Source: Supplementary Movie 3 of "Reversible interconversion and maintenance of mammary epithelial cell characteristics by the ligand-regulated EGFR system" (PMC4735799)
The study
The authors grow MCF10A, an immortalized human mammary epithelial cell line that depends on EGF receptor signalling for growth, in medium with either EGF ("E-cells") or the lower-affinity ligand amphiregulin ("A-cells") at equal molarity, and compare the cells' shape, contacts, movement and gene expression.

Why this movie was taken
By file order it is probably the first of four movies (2a-d in the text) from an experiment testing an antibody that blocks the adhesion protein E-cadherin. The condition is not labelled; it is most likely E-cells without the blocking antibody, but this is unsure. It is a single-panel, transmitted-light (phase-contrast type) time-lapse with no fluorescent marker. The printed clock runs from 1 h 00 min to 36 h 40 min, with about 20 min between frames. No scale bar is shown.

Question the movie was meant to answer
How do the cells move over time, and how do they behave towards neighbouring cells?

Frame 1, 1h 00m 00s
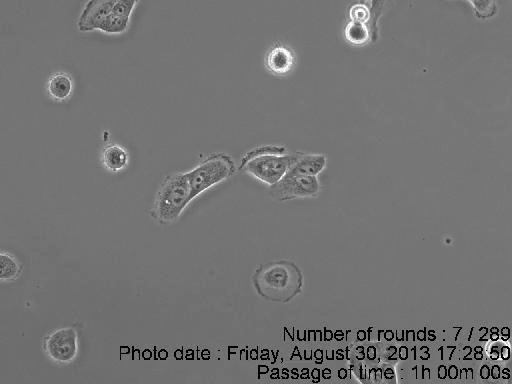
These are MCF10A cells, human mammary epithelial cells plated sparsely enough that each can either wander alone or hold on to a neighbour. EGF receptor signalling through ERK, PI3K and Rac drives both their division and the actin polymerization that pushes lamellipodia forward, while E-cadherin, linked through catenins to actin, joins cells at their contacts. The two compete: motility pulls neighbours apart and adhesion holds them together. The movie probes that balance, probably in EGF-grown cells without the blocking antibody, although the condition is unlabelled.

At one hour the population is a mix of single cells and small groups of two or three. Grouped cells are flattened, with nucleoli visible in their nuclei, and they lie flush along shared borders; phase contrast cannot show whether E-cadherin is engaged there. Their protrusions face free substrate: the central pair and the neighbouring trio each carry a curved, dark, probably ruffling lamellipodium on an outer edge, so they look polarized to migrate. One lone cell instead spreads a lamella all around its nucleus, with no obvious front. Several others are round and phase-bright, meaning weakly attached, mitotic or dying; one frame cannot distinguish these. Speed, direction and the stability of contacts remain to be seen.

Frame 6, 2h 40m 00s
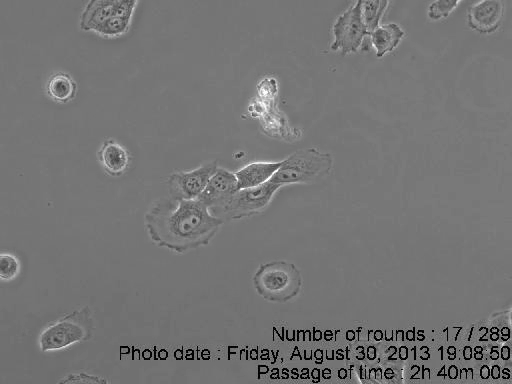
The two central groups have met and merged without repelling each other, so contact here redirects motility rather than stopping it. By 1h 20m, the trio's ruffling front cell appears to have slid alongside the pair's leader. It then seems to crawl on past the dividing cell, trailing a thin tail at 2h 00m, and ends as the broadly spread cell at the cluster's far end. Such sliding suggests that junctions, probably involving E-cadherin, are remodelled while Rac-driven lamellipodia pull at free edges.

One member of the former pair rounds up at 1h 40m and is replaced by two small, flattening daughters by 2h 20m, taking the cluster from five cells to six. Mitosis therefore proceeds within the group, and both daughters stay attached.

The paired round cells at the upper edge flatten and spread, so they were viable. The isolated round cell becomes lobed and blebbed at 2h 40m, consistent with death or blebbing during division. The lone cell with a lamella all around it barely moves, so spreading alone does not produce migration.

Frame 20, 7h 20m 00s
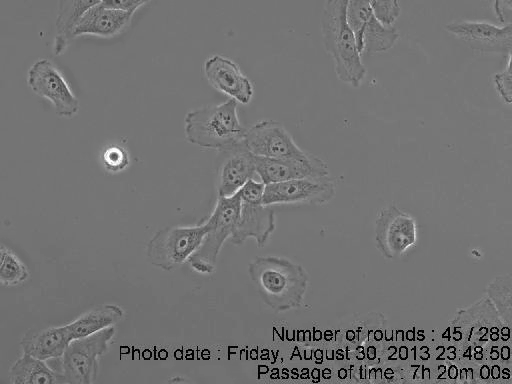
The cluster keeps rebuilding itself: cells trade neighbours, leave and re-contact within tens of minutes. The broadly spread leader stays, while the cell at the opposite end pulls away, its rear a long tether by 4h20m that is free by 4h40m. Protrusive traction and rear contraction probably overcame its last contact. Another cell hangs by a tail at 6h40m, points that tail at the lone lamella cell at 7h, yet lies against a cluster neighbour by 7h20m. Cell-cell adhesion, probably through E-cadherin, looks strong enough to hold cells together but labile.

Division also proceeds inside the cluster. One cell is two spheres at 3h and flat daughters by 3h20m; the former leader rounds at 5h40m and cleaves by 6h, one daughter flattening first while the other stays round to 6h40m. The lobed, blebbing cell was probably dividing, since it becomes two cells that flatten with ruffles facing apart, one then joining the cluster. A cell at lower left rounds and splits between 5h and 5h40m.

One former round cell now spreads and elongates. Another stays compact from 4h20m onward, unusually long for mitosis, suggesting arrest, poor attachment or death.

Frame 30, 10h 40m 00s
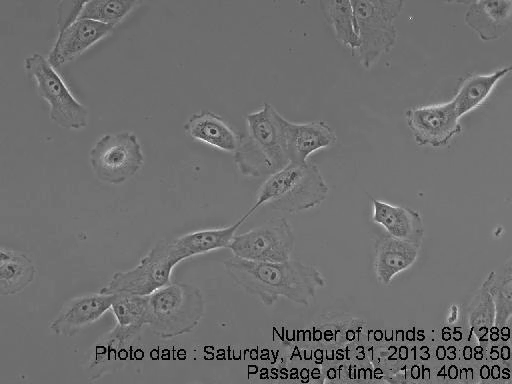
The cluster has become an open chain that trades members with the cells around it. The clearest case is the cell at its lower-left end, which breaks off between 8h 20m and 9h 00m. Now alone, it turns round, its lamella swinging from the side away from the cluster to the side facing it, and by 10h 40m it touches the cluster's upper end. Losing a contact therefore seems to free the cell to repolarize, probably by moving Rac-driven protrusion to a new edge.

By 9h, the lone cells above and below the cluster have joined it. On its far side, a cell stretches outward, apparently breaks away after 10h, and pairs with the lone cell there. The lower end now reaches the lower-left group, while a thin tether spans the thinning middle, so contacts yield under traction but re-form readily.

The persistently round cell flattens from 8h 20m as a single cell, so it was slow to spread, not dying. It then stays nearly in place.

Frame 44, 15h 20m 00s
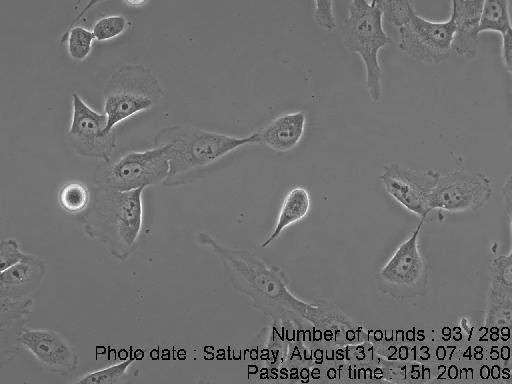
The groups dissolve and re-form with different partners, so adhesion limits this motility without fixing who sits beside whom. The tether between the upper and lower cluster has gone by 11h, and the cell that had just turned to touch the cluster leaves, its lamella now facing away. Unattached, it covers about one rounded-cell diameter every 20 minutes; it slows to under half that once it meets a lower-left cell at 12h20m and the slow spreader soon after. It holds both for about two hours, then frees itself from each by 15h and stays beside the upper-left cell. Contact therefore slows it but does not capture it.

The slow spreader, still almost stationary, becomes a hub: a fan-shaped cell crawls in from below and another from the old cluster, towing a neighbour by a thin link. The released end cell of the old cluster reaches the former right-hand pair by 14h20m, while its last thread to the cluster persists until then and is gone by 14h40m. Contacts probably fail where actomyosin tension narrows them to tethers.

A right-edge cell divides by 12h. An upper-left cell rounds at 14h40m and is two linked, compact daughters by 15h20m. The newly rounded, bright cell beside the hub is probably entering mitosis.

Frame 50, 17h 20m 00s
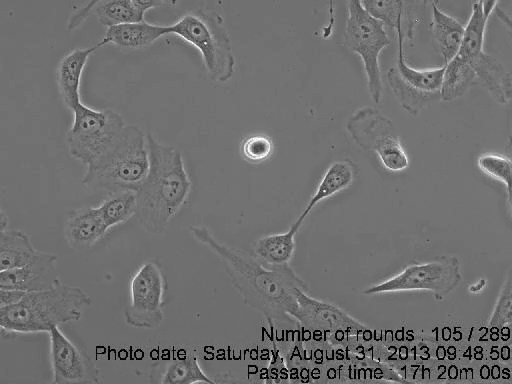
Division now both adds cells and loosens contacts. The round cell beside the hub was indeed mitotic: by 16h it is two daughters, which flatten against each other and the cluster. The central pear-shaped cell rounds by 15h 40m and has cleaved by 16h; its daughters crawl apart, joined only by a thin link. The cell at the end of the hub-side link rounds at 16h 20m and is free by 16h 40m, while its former neighbour retracts its tail and spreads. Mitotic rounding, which weakens substrate adhesion and raises cortical tension, probably helped break that already narrow contact. The rounded cell is slightly oval by 17h 20m, perhaps nearing anaphase.

Traction alone also separates cells: in the right-hand trio the lower tether is gone by 16h 20m and the remaining one by 17h, leaving three single cells. Meanwhile the upper-left daughters spread into a chain bridging the neighbouring groups. The roaming cell frees its tail and joins this chain by 16h 40m, while the fan-shaped cell leaves the hub.

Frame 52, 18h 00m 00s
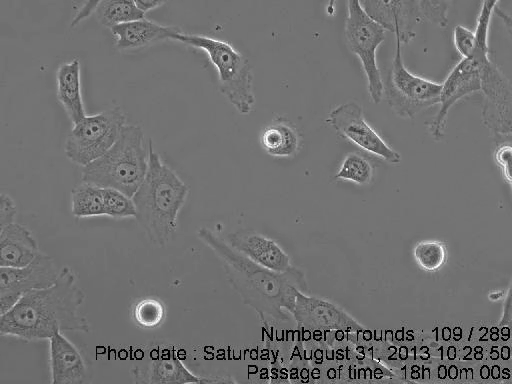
Division again cuts and resets contacts here. The slightly oval mitotic cell is two cells by 17h40m, as suspected, but its daughters recover unequally. One is already flattening while the other stays round and phase-bright, and at 18h the round one sits partly over its sister, probably because its substrate adhesions are slower to re-form.

The thin link between the pear-shaped cell's daughters has gone by 17h40m, freeing them to choose different neighbours. One flattens along the broad, elongated cell that its mother had been tethered to before division, so a contact lost before mitosis is regained by a daughter. The other shortens beside a lone cell with a visible gap between them.

New rounding follows: a lone cell below the left cluster is spherical by 17h40m, and the cell near the lower right retracts its tail, then rounds by 18h. Both are probably entering mitosis, though detachment remains possible. A right-edge cell rounds and becomes two-lobed, consistent with cleavage.

The upper-left bridge also snaps by 17h40m without local rounding, pointing to traction. Below it, the paired small cells instead pack against the cluster, sharing a straight free edge that suggests tension.

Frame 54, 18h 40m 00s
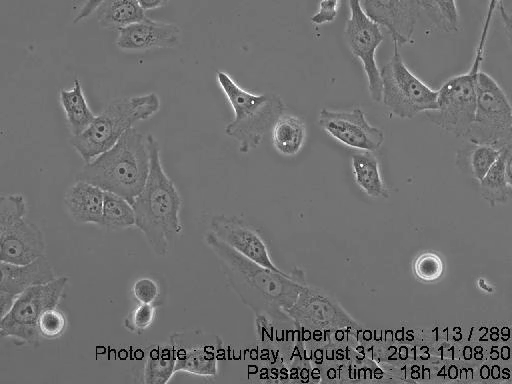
Mitosis is resetting adhesion here without always severing it. The lone sphere below the left cluster had indeed entered division: it cleaves between 18h20m and 18h40m, and one daughter already shows small protrusions. The right-edge cell's cleavage is also confirmed, its daughters flattening by 18h40m along a straight shared border. The lower-right cell stays spherical, still consistent with mitosis. At lower left, a cell narrows to a spindle, then rounds up against the cluster cell it was touching. It probably gave up substrate adhesions while its cell-cell contact held and drew it in, so rounding need not break contacts.

Traction continues alongside. The upper-left roamer stretches its rear into a tether by 18h20m, frees and shortens it by 18h40m, and its broad lamella reaches the compact central pair. These two sisters now share one outline, with the round one's dark body lying against a row of nucleoli pushed to the other's side. One probably lies over its sister or has partly entered it; in other epithelial cells a freshly divided daughter can invade its sister or a neighbour [PMC5505699]. The pear-shaped cell's compact daughter now appears to touch its lone neighbour, closing their gap.

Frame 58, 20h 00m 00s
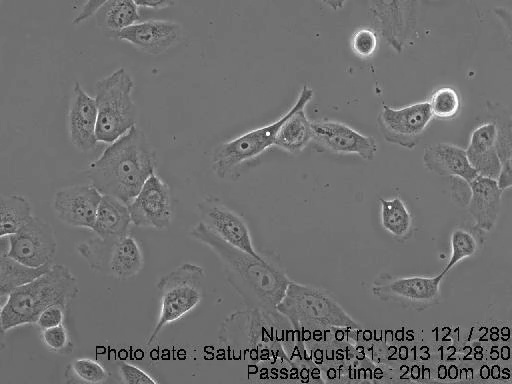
Rounding cells let go of some partners and keep others, and the daughters then rebuild the groups. The lower-right sphere was indeed mitotic: it has cleaved by 19h, and its daughters spread and crawl apart until only a thin link joins them at 20h. The cell that rounded against the lower-left cluster also divides, between 19h20m and 19h40m, with its daughters still attached. Below the left cluster, one daughter reaches the group while tethered to its sister; by 20h that tether is gone and it is flattening there, so its new contact outlasted the sibling link.

In the upper-right group, two cells narrow and round by 20h, probably entering mitosis. One is left with only a beaded, barely visible thread, like a retraction fibre; the other stays against one neighbour but parts from the second, which now abuts the right-edge daughters.

The lone central cell swaps partners, leaving the pear-shaped cell's daughter by 19h20m and joining the compact central pair and the roamer in a chain. Within the pair the round sister's bright rim has faded, but its body still lies against a nucleus pushed to the edge, so the two remain overlapped.

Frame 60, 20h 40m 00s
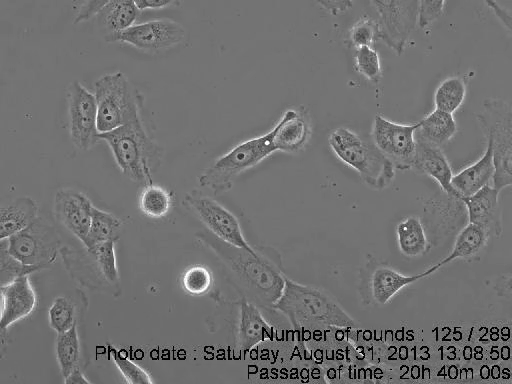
Division and traction are again reshuffling contacts, and daughters are joining neighbours within about 20 minutes of cleavage. Both rounded upper-right cells were mitotic: by 20h20m one has elongated and the other has cleaved, and by 20h40m both daughter pairs are flattening. One daughter regains a pointed contact with its mother's neighbour, which now abuts the right-edge group. The other cell keeps its thin beaded thread at 20h20m and divides roughly along it; retraction fibres have been proposed to help orient spindles in other cells [PMC7521479], and may do so here.

The left cluster splits in two as its large middle cell draws away from the lower trio. Its right-hand member rounds, losing the lower thread but keeping the upper one. The tailed cell below also retracts and rounds, so both are probably entering mitosis.

In the central chain, the right-hand cell's link thins and breaks, and its ruffled front reaches the upper-right group. The lower-left daughters elongate and separate from their former cluster while staying together.

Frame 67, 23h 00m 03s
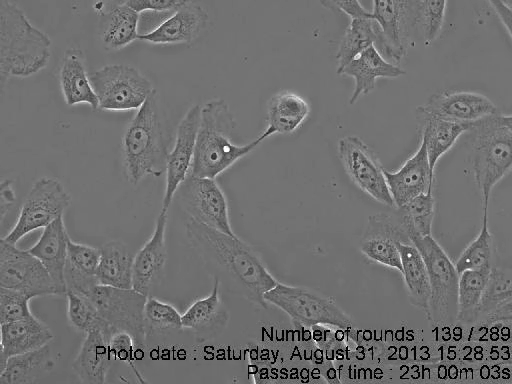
Division now supplies the cells that join groups together, and the lower-left cells knit into a near-continuous sheet. Both suspected cells were mitotic. The sphere below the left cluster cleaves by 21h, and its daughters flatten and crawl apart: one reaches the central cells, the other the sheet by 22h20m. Their persisting link lets one sibling pair bridge two groups. The isolated sphere cleaves only by 21h40m; its daughters spread, and one lies against the sheet at 23h.

A far-left cell also rounds and divides, its daughters re-flattening into its group. That group and the neighbouring trio meet from 21h40m. The sheet's smooth, concave free edges suggest shared actomyosin tension, and the gap opening between two far-left cells shows its contacts still yield.

In the central chain, the roamer's front settles against the central cells while its rear contact with the compact pair narrows to a tether by 22h and holds. In that pair a nucleus with two clear nucleoli lies beside a separate, darker body, so the sisters born at 17h40m probably still overlap, or one still lies inside the other. At lower right, two tailed or compact cells pair and join the larger group, consistent with rising density favouring contact.

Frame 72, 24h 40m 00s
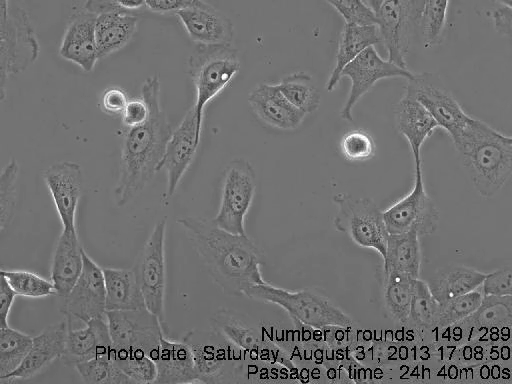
Traction is pulling the central chain apart while mitosis removes contacts elsewhere, so this network stays fluid. The link from the chain to the lower-left sheet breaks by 23h40m. The roamer, recognizable by its bright inclusion, crawls away, drawing its rear contact into a thread that has gone by 24h20m, yet it keeps its contact with the slender neighbour. Probably forward protrusion and actomyosin contraction load the narrowest junctions until they fail.

The compact pair comes apart: by 23h20m two nuclei and two lamellae lie side by side, with a sharp straight border from 23h40m. No sphere or furrow precedes this, so these are probably the sisters born at 17h40m, now spreading apart after about five and a half hours of overlap. If one had been inside the other, it has escaped alive, as a minority of internalized MCF10A cells do [PMC10907354]. Their tether to the roamer is lost by 24h.

An upper-left cell narrows at 23h40m, is spherical by 24h and has cleaved by 24h40m, one daughter resting against or over the slow spreader-like cell beside it. Its freed former neighbour moves up to join another group. A separated right-hand cell is now round, probably entering mitosis. Meanwhile, the star-shaped cell reaches the right-hand group, and several stretched necks still hold.

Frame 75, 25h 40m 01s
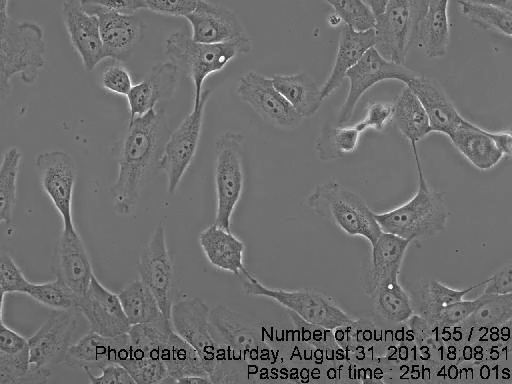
The network gains links again as daughters spread and migrating cells reconnect, while rounding cells let go of substrate but keep their partners. The right-hand sphere was mitotic: still round at 25h20m, it is two cells by 25h40m. The sisters remain joined by a narrow bridge, probably the midbody; one extends a thin lamella and the other appears to touch the right-hand group. The upper-left daughters flatten too, one against the slow spreader-like cell.

The roamer reaches the upper group by 25h20m while keeping its stretched link behind. The two sisters that had come apart spread, still sharing their border, until they appear to meet the right-hand group's pointed tail.

Below, the broad central cell withdraws its margins between 25h20m and 25h40m but stays attached at both ends; a right-edge cell likewise compacts. Both are probably entering mitosis, though contraction alone is possible. The long right-hand neck thins to a thread without breaking, so some contacts bear tension for an hour or more.

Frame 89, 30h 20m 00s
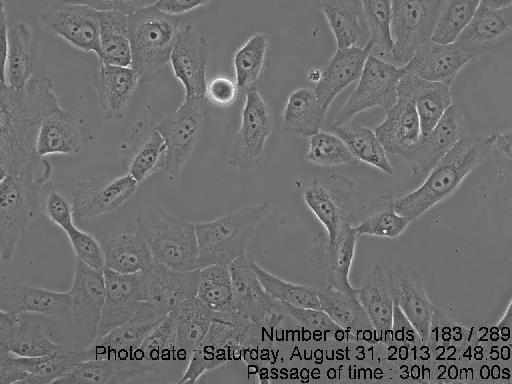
The cells are both multiplying and regrouping, but a lost contact is often soon replaced. The long right-hand thread has broken by 26h, after bearing tension for well over an hour. Its owner then polarizes: a broad lamella advances into free space while the rear stretches into a tail. By 28h40m its front has reached the upper group and its tail meets the cell with the lower bright inclusion, which follows upward. Traction through the new contact may draw that cell along, though it could be crawling itself. The leader's former partner also detaches and is alone by 28h, but is back in contact below by 30h20m.

Both suspected cells, central and right-edge, had divided by 26h20m. The slow spreader-like cell loses its tether and is spherical by 28h40m; its daughters rejoin a slender neighbour by 29h40m. A stretched cell at the sheet's left rounds while still held by a neck, divides by 29h40m, and leaves its daughters strung together above the sheet. The roamer lets go of its slender neighbour and settles among the upper-left cells, which pack along straighter borders, consistent with firmer adhesion. An upper central cell, now spherical, is probably entering mitosis.

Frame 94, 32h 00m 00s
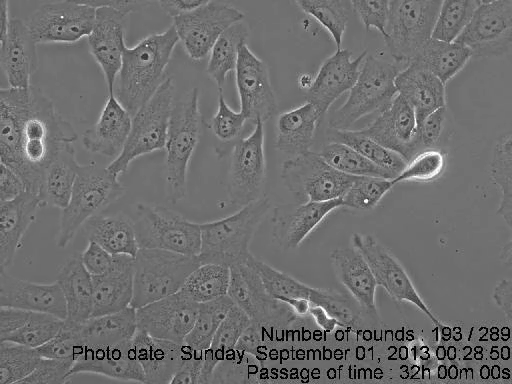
The cells are trading broad contacts with the substrate and with some neighbours for tighter links with others, through both division and traction. The right-hand leader shows this most abruptly: still spread at 31h 40m, it has pulled in its front by 32h to become a bright teardrop, held by a narrow neck to the cell with the inclusion. It is probably entering mitosis, though a failed front adhesion could cause the same recoil. Meanwhile its followers detach from the lower sheet; the lowest one draws its anchor into a tail, frees it by 31h 40m and packs against its partners.

The upper central sphere was mitotic, cleaving by 30h 40m; its daughters flatten, then stretch a thin link while contacting neighbours. A left-sheet cell rounds and divides by 31h 20m, but its daughters remain round at 32h. A lower cell rounds by 31h 40m and becomes irregularly two-lobed, suggesting cleavage, though blebbing death is possible.

The lower-left sisters' neck breaks by 31h 40m, while two lower-right cells crawl into free space, lamellae leading and one tail trailing.

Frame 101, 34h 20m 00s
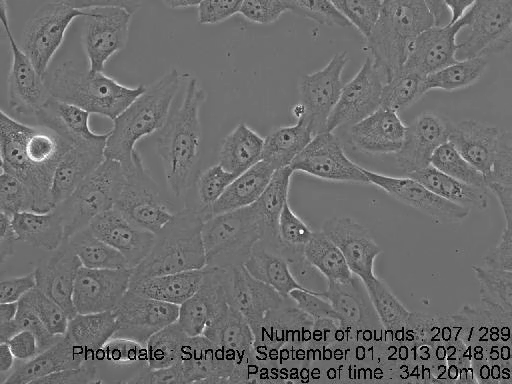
Traction and division again cut some links as others form, and the central cells now knit to the lower sheet. The right-hand teardrop was indeed mitotic: it has cleaved by 32h20m. One daughter flattens by 32h40m, but its sister is still round at 33h20m, so adhesion recovers unevenly; both then lie among the right-edge cells. An upper-right cell rounds by 32h40m, cleaves by 33h and re-spreads by 33h40m. The lower two-lobed cell was probably dividing, not dying, since it too flattens.

The left-sheet daughters close up against each other instead of spreading, and from about 33h20m they share a single smooth outline. A notch and faint line across it return by 34h20m. Either the sisters are pressed together on top of the sheet, or their furrow had regressed, as in failed cytokinesis; the returning line favours the first.

A central cell loses its long upper neck by 33h and packs against its neighbours. The cell with the inclusion turns toward the sheet and touches it by 34h20m, still tethered behind. Two spindle-shaped cells advance, lamellae leading, one keeping a stretched rear contact.

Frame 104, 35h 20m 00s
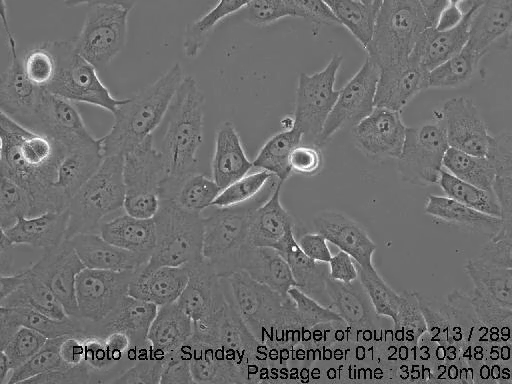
Several cells now enter or complete mitosis within the hour, and each loosens its hold on the substrate while keeping only some of its neighbours. The broad central cell is still joined to the right-hand spindle cell at 34h40m. By 35h it has recoiled into a teardrop held by a narrow neck on its other side, and by 35h20m it is a sphere. Its freed partner draws in toward the right-edge group, suggesting the lost link was under tension.

The cell beside the one with the inclusion goes further: it narrows, rounds by 35h, and is two already flattened daughters by 35h20m, touching each other and both neighbours around a small gap. A bottom-left cell has cleaved by 34h40m. An upper-left cell loses its thread and becomes spherical, while a central chain cell shrinks to a bright spindle; both are probably entering mitosis.

The left-sheet pair shows a sharp partition from 35h, with a body on each side. Two sisters pressed together, slow to regain the substrate, now explain it better than failed cytokinesis, though a furrow that regressed and formed again cannot be excluded.

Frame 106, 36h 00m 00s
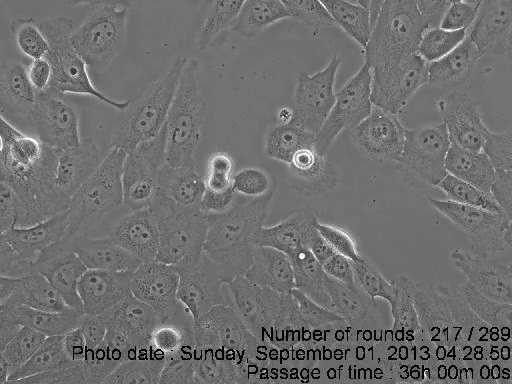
The central bridge fails as both cells that formed it enter mitosis. The spindle and its triangular neighbour become two touching spheres by 35h40m. Their links to the upper chain cell are gone, and the lower cell that met them there has drawn its neck back to a concave edge. Cortical rounding probably pulled on these thin contacts, which may already have been under traction. By 36h one sphere appears to have divided into two flattening daughters resting against the sheet, while the other is a dumbbell in cleavage.

The neighbouring sphere has given way to a smaller bright round body with a thin skirt spread around it. The body's diameter has fallen by about a fifth, as expected if it holds half the former volume. The cell has therefore probably divided, one daughter flattening beneath its still round sister, although no furrow falls on a frame.

The upper-left sphere was mitotic, cleaving by 35h40m. A bottom cell contracts away from its neighbours, opening small gaps, and is spherical by 36h. The cell bordering the newly packed lower daughters narrows to a spindle, probably the next to divide.

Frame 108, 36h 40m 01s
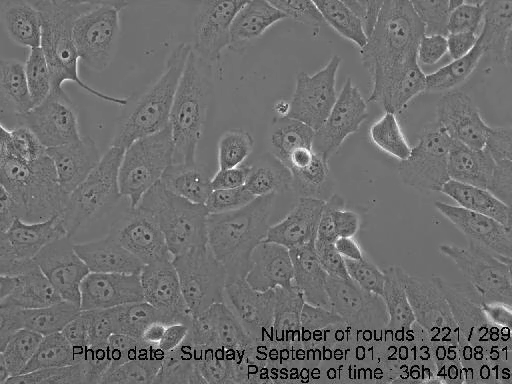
Mitosis is now refilling the contacts it loosened, as most daughters flatten against both sisters and neighbours within about 20–40 minutes. The central dumbbell completes cleavage by 36h20m, and two sister pairs form a tight foursome against the sheet; its upper member is held only by a narrow neck at 36h40m. The bottom sphere and an upper-right cell have also cleaved by 36h20m; the upper-right sisters share a straight border by 36h40m. The spindle was indeed next: round at 36h20m, it is two cells by 36h40m, one already flattened.

Respreading can be much slower. Beside the persistent bright body, the skirt now shows its own nucleus with nucleoli, so that sphere did divide and its daughters respread unequally. The left-sheet pair flattens only now, about five hours after its furrow appeared.

Elsewhere, the broad cell bridging the upper-right and right-edge groups contracts abruptly after 36h20m. It loses its left-hand neighbour but stays anchored at both ends, probably entering mitosis under tension. The upper-left daughters flatten, one elongating between neighbours. The cells thus remain motile and their adhesions selective and replaceable, even as density rises.

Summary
MCF10A cells behave here as a motile population whose contacts are continually made, stretched, broken and replaced. Lamellipodia, probably driven by EGF receptor signalling through Rac, pull at free edges, while adhesion, probably through E-cadherin, holds neighbours until contacts narrow to tethers and fail. At 1h most cells are single or in twos and threes. By 2h40m two groups have merged, and from 4h to 15h cells leave, repolarize and join new partners. Divisions occur from 1h40m and become frequent from about 15h to the end, adding a second source of change: rounding cells lose some contacts, and their daughters often flatten against neighbours within 20–40 minutes. By 23h the lower-left cells form a near-continuous sheet. Covered area rises from roughly 15% at the start to roughly 80% at 36h40m, through division, spreading and probably immigration, although gaps and tethers remain. Rising density thus gives cells more neighbours without visibly fixing their positions.

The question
Largely answered by description. The cells move individually, with a lamella ahead and often a tail behind, and they turn after losing contact (8h20m–10h40m). One roamer, unattached, covers about a rounded-cell diameter every 20 minutes, drops to under half that on meeting neighbours at 12h20m–13h40m, and frees itself after about two hours; a lone cell with lamella all round hardly moves for almost six hours. Contact therefore slows cells but does not reliably repel or capture them: groups merge by 2h40m, and links break and re-form through 24h40m and 30h20m. Some neighbours pack tightly, as in the sheet at 32h and 36h40m, so adhesion is real but replaceable. Two companion movies (Supplementary Movies 2 and 5) show cells kept in compact, cohesive islands, whereas this one resembles the loose, exchanging cells of Supplementary Movie 1, which fits E-cells. The movies carry no condition labels and no adhesion marker, so E-cadherin's part is not shown here. Only one migrating cell was tracked, and 20-minute intervals can hide brief contacts.

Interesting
First, mitotic rounding cuts contacts selectively: at 16h20m–16h40m a narrow link is lost, while at 18h40m a rounding cell stays against its neighbour. Contact width or tension may decide the outcome. The pattern is clear, its cause uncertain. Labelled E-cadherin and laser cutting of tethers would test it.

Second, sisters sometimes respread unequally, and one can stay over the other. The cell that divides at 17h40m leaves a round daughter overlapping its flattened sister, with a nucleus pushed aside, until they spread side by side at 23h20m, with no new rounding in between. Simple overlap is possible, and so is temporary invasion of one sister by the other, since mitosis can drive such entosis in other epithelial cells [PMC5505699] and some internalized MCF10A cells escape [PMC10907354]. The pair at 35h40m–36h40m begins similarly. That the two are sisters is fairly sure, but whether one was inside is not; membrane labels with z-stacks would decide.

Third, a left-sheet cell furrows by 31h20m, closes into one outline from about 33h20m, shows a partition again by 35h and flattens at 36h20m–36h40m. Sisters pressed together are likelier than failed cytokinesis, which would risk tetraploidy, but confidence is low. Histone and membrane markers at 2–3-minute intervals would distinguish these.

